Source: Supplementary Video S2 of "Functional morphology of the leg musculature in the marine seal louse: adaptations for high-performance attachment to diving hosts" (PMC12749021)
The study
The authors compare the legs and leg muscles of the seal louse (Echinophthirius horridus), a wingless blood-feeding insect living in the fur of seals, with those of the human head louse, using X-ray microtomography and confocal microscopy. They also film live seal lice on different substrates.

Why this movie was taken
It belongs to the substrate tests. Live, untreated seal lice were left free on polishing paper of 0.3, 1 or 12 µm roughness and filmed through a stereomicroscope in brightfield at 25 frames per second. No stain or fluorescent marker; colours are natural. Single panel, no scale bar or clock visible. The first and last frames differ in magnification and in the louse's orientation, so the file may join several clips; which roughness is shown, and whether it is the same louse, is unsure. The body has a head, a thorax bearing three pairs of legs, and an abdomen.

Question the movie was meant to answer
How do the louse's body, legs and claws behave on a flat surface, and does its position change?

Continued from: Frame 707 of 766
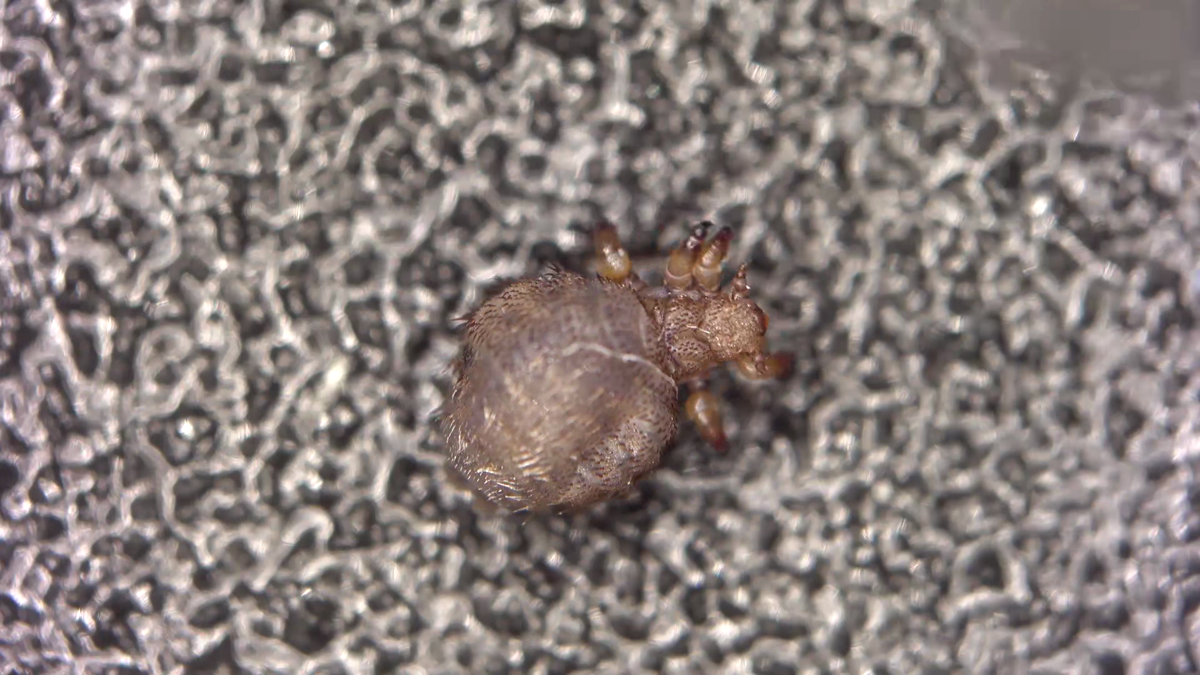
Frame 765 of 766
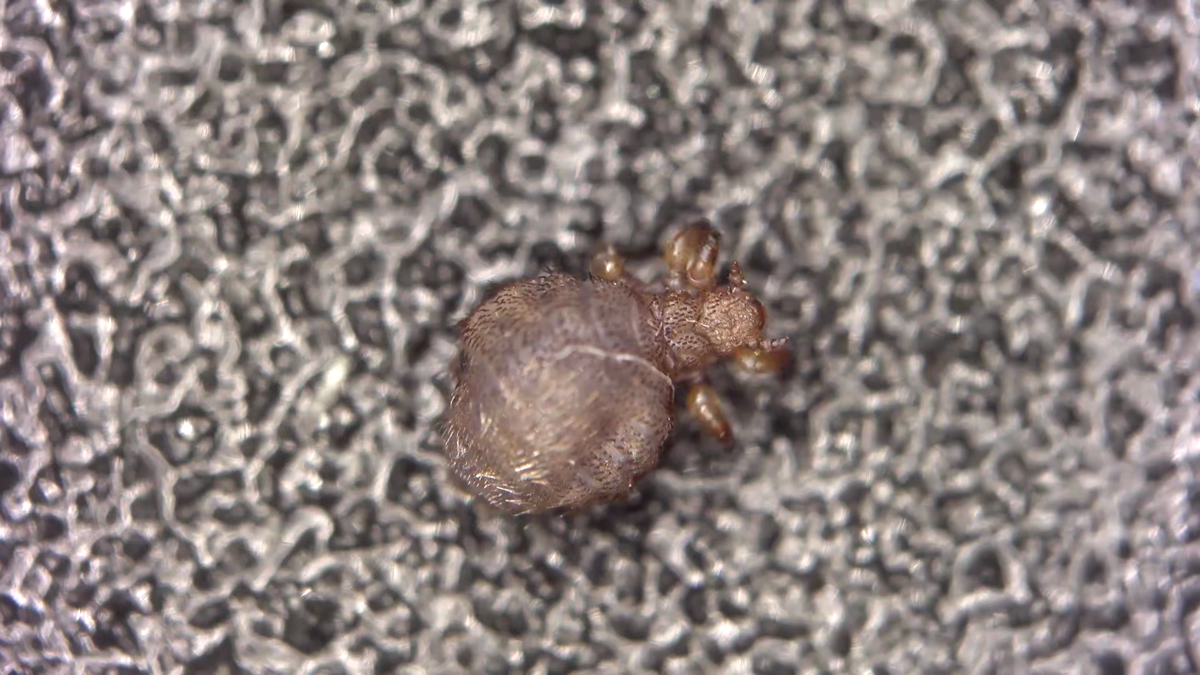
The louse runs its legs through another stepping sequence, returning near its starting pose without walking away. Over 2.3 s the left foreleg reaches beside the antenna while the middle leg swings back to lie parallel with the hind leg. By about 1.9 s the middle and forelegs are together again with dark claws showing; they then overlap and shorten in view, probably flexing or tilting. The right foreleg draws in beside the head and reaches out again, and the right middle leg shortens, then re-extends.

The head sways slightly, but the abdomen stays in place on the paper. Leg movement therefore continues after the probable tool has left, favouring an ongoing rhythm over a reaction to it.

Across the movie, the louse can turn and occasionally creep forward, but most strokes bring no advance. Claws built to close around hair probably gain only brief purchase here, too little to haul the heavy abdomen far, though claw contact and thrust by hidden legs remain unresolved.

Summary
The seal louse is built to clasp hair: its curved claw closes against a thumb-like projection of the leg, with soft pads between them (PMC10770372). On hairless paper its short legs keep stepping, but they rarely move the large, soft abdomen. During the first 5.6 s or so (frames 1–141), the legs reach and withdraw while the forebody gains a little ground and the abdomen stretches, lags or slips. From about 5.6 to 13.3 s (frames 141–333) the louse turns right, thorax first and abdomen later, and hauls its abdomen along in short lurches. It then advances by about 7–8% of body length by 14.7 s (frame 367), its clearest straight walking. Altogether the abdomen is moved by about 30% of body length in these 9 s. After that, mainly the legs move: they swing, tuck and reopen until 19.4 s (frame 485). The forebody turns left by 23.2 s (frame 581) and mostly back right by 27 s (frame 677), then stepping continues in place to the end. Over these last 15 s or so the abdomen slides a few percent either way but ends about where it began. The legs probably find brief purchase and slip often, with abdominal weight and friction resisting thrust, but claw contact was never resolved.

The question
The movie answers partly. The louse does change position: its heading ends nearly a quarter-turn to the right of the start (compare frames 1, 371 and 765), and its abdomen is moved about a third of a body length, almost all between frames 141 and 367. From frame 389 to 765 it gains nothing net despite turns and continual stepping. The legs reach, fold and swing, and dark, probably open claws show in frames 139 and 371. Whether the claws grip, slip or miss the paper cannot be seen from above, and hind-leg thrust is largely hidden. This movie alone cannot show that roughness or claw design limits walking. In the study's movie of a louse on seal hair, the animal walks steadily forward by roughly a third of its body length in under 4 s if that film also runs at 25 frames per second, which fits the idea that it lacks purchase here; one film of each, perhaps of different lice, is only suggestive.

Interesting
First, the abdomen lags in turns both ways (frames 141–333, 485–677) and its flank bulges on the inside of the bend. It may act as a friction anchor while the flexible body front steers, though it is not a firm one, since it also slides sideways by about 5% of body length (frames 529–545, 597–617). I am fairly sure of the lag, less of the cause. Side-view filming with force measurement beneath the abdomen could test this.

Second, some leg swings are nearly complete within 0.08 s (frames 79–83, 367–371), and stepping persists without advance. This could reflect unloaded recovery strokes driven by a central rhythm; confidence is moderate. High-speed filming from below on clear, textured surfaces could relate step timing to claw load.

Third, one lurch of the whole body, about 5% of body length within 0.2 s, comes just as the right middle leg finishes folding (frames 201–211). A single well-placed claw may be enough to haul the abdomen, so progress on paper could depend on chance catches on the relief. Confidence is low, because left legs move too and one event is not a pattern. Filming many lurches from below, on papers of different roughness, could show which claw is caught each time.

